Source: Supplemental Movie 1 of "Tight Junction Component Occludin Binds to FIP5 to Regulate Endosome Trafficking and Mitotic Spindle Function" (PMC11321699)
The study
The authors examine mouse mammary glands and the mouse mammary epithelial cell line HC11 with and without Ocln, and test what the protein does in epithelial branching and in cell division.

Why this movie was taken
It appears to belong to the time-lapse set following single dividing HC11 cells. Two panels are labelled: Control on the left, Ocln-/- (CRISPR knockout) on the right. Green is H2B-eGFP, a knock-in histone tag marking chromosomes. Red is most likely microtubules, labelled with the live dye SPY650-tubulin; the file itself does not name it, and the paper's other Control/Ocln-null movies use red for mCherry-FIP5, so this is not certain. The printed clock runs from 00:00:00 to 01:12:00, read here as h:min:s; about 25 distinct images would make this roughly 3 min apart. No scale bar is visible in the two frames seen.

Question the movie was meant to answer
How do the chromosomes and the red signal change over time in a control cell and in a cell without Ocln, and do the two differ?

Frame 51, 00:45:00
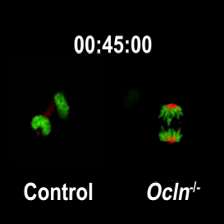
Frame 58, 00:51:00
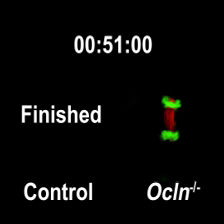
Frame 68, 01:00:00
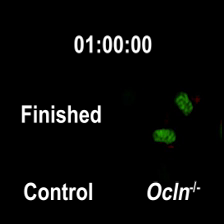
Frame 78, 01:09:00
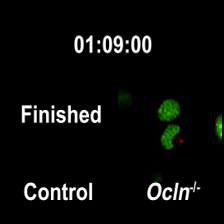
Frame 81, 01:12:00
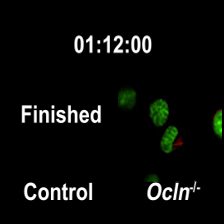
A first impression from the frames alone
Knockout bridge signal disappears in one step and the nuclei then come almost together, leaving cytokinesis failure open. Seen: a bright narrow microtubule bundle at 57 min is only a trace at 60. The nuclei then close from their widest separation to nearly touching at 66 min, and part again by 69 to 72. Fifteen minutes after clear sister separation the control still shows a band joining its two nuclei, while the knockout's is almost gone. Known: nuclei often reapproach as daughters spread, but they also do so when a furrow regresses and a binucleate cell forms. Inference: early loss or displacement of the midbody is possible and would fit the paper's interest in cytoplasmic division. The later re-separation, and a focus change suggested by neighbours fading, favour an ordinary explanation.

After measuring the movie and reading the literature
Vanishing division bridge does not show failed division
In the one Occludin-lacking cell that could be followed, the microtubule bridge between the two new cells vanishes from view and the nuclei then move close together, but with no cell outline and no depth images this cannot show failed division, and a bridge leaving the focal plane or ordinary bridge breakdown is more likely.

The decisive tests cannot be run: this cell has no membrane marker, no midbody marker and no depth images. What follows rests on one knockout cell.

After chromosomes separate, spindle microtubules are gathered into a bridge joining the daughters until they are cut apart. The first reader saw this bridge vanish in an Occludin-null cell and the nuclei close up, and asked whether division was failing.

The events are in the pixels. Red between the knockout nuclei peaks at 54 min, halves by 57 and is essentially nil at 60 (29168, 13861, 0). Nuclear centres are 40.2 px apart at 57 min, 21.7 at 66 and 28.5 at 72. The edge gap closes to 4.1 px and reopens only to 6.4, so the re-separation is weaker than described.

In the three comparison cells (control, shScrb, shFip5) the bridge is never lost before the trace ends, and none shows a comparable approach. That favours a real event in this cell. So does sharpness: both knockout nuclei are as crisp at 60 min as at 57, and the bridge does not return in four images.

The imaging nevertheless makes bridges appear and disappear. The control's own band drops from 17019 to 1401, then an intense wedge appears just as one daughter nearly vanishes. A whole shFip5 cell vanishes for one time point. In the knockout, the upper daughter swings sideways, total nuclear green dips 23%, and the two nuclear profiles then change size in opposite directions, as a tilting pair would. I put a bridge leaving the plane at about 50% and real early dismantling, without failed division, at about 38%. These are judgements, and the margin is small.

Failed cytokinesis, about 7%, needs more than is here. The nuclei keep separate outlines, the tubulin tuft lies beside the lower nucleus rather than between the two, and recording stops 27 min after separation. The control ends 18 min after separation, before the approach develops, so it cannot serve for that comparison; shFip5 covers it to 21 min and does not approach.

The paper scores a small abnormal-cytokinesis class (Fig. 3F), but its example, Movie 3, is a violently blebbing cell. Fig. 3B''' shows an Ocln-null telophase with only a stub of red where the control has a thick bridge; the paper makes no comment, and it may or may not be this cell. Searches found no report linking Occludin to bridge lifetime.

Verdict: observation confirmed in 1 of 1 Ocln-null cells that could be followed; as evidence of cytokinesis failure, not supported. Nuclear repositioning as daughters spread is general knowledge; no paper I opened measured it.

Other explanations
Real early dismantling, cutting or sideways displacement of the bridge microtubules in this cell, without failed division: about 38%. For: corridor red halves by 57 min, the bundle narrows, nuclei stay sharp at 60 min, no return in 4 images. Against: 3 of 3 comparison bridges last to the end of their traces (15-21 min). Whether this would be normal variation or due to Occludin loss cannot be told from 1 cell.

Furrow regression and binucleation: about 7%. For: 46% approach to a 4-px gap after bridge loss, not seen in shScrb (to 18 min) or shFip5 (to 21 min). Against: outlines stay separate, the gap reopens slightly, and the tubulin tuft at 66-72 min lies to the outer right of the lower nucleus rather than between the two. Membrane between the nuclei untested. The paper's own 'abnormal cytoplasm division' example (Movie 3) looks different: blebbing with several cell bodies.

Occludin-specific bridge loss (a subset of the two above): about 6%. For: Fig. 3B''' shows an Ocln-null telophase at 21 min without a complete bridge, while Fig. 3A''' and Fig. 6D''',E''' show one. Against: selected single images, no count, possibly the same cell.

Bleaching: about 1%; polar and perinuclear red recovers (3014 at 60 min, 7325 at 72 min). Other: about 4%. Approach as pure tilt is unlikely (inference), since both nuclei are in section at 66 min, though the upper one has a blurrier edge there (0.26).

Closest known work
Nearest: PMC11321699 (source, opened): abnormal cytokinesis in a few Ocln-null cells and an uncommented bridge-poor telophase in Fig. 3B'''. Left as new: only one timed example of bridge loss followed by nuclear approach, cause unknown.

PMC2893098 (opened, passages): live tubulin and centrioles through cytokinesis in HeLa, MCF 10A and mouse mammary KP-7.7 cells, with bridge disassembly and mobile centrioles. Same stage and tissue type; no Occludin, and no nuclear-approach measure in the passages read.

PMC4844753 (opened, passages): binucleate mammary alveolar cells from failed cytokinesis in late pregnancy. Same possible outcome, different setting, no Occludin.

PMC4976216 (abstract only): Rab11/FIP5 endosomes go to the midbody during lumen formation.

PMC8933627 (abstract only): Rab11 endosomes and centrosome movement toward the bridge before abscission.

Searches for Occludin with midbody, abscission, centrosome or binucleation gave no direct precedent.

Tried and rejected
Repeated or spliced frames: only regular 3-4 frame holds found. Bleaching: rejected, other red recovers. Threshold effect: rejected, raw red at 60 min is near zero between the nuclei. Whole-field defocus at 60 min: looked for with two sharpness scores and not found, which counts against my preferred explanation; tilt of the bridge alone remains possible. Matching Fig. 3B to the movie: inconclusive, by eye only. A sixth movie was refused by the limit. All 40 calls are used, so nothing further could be run.

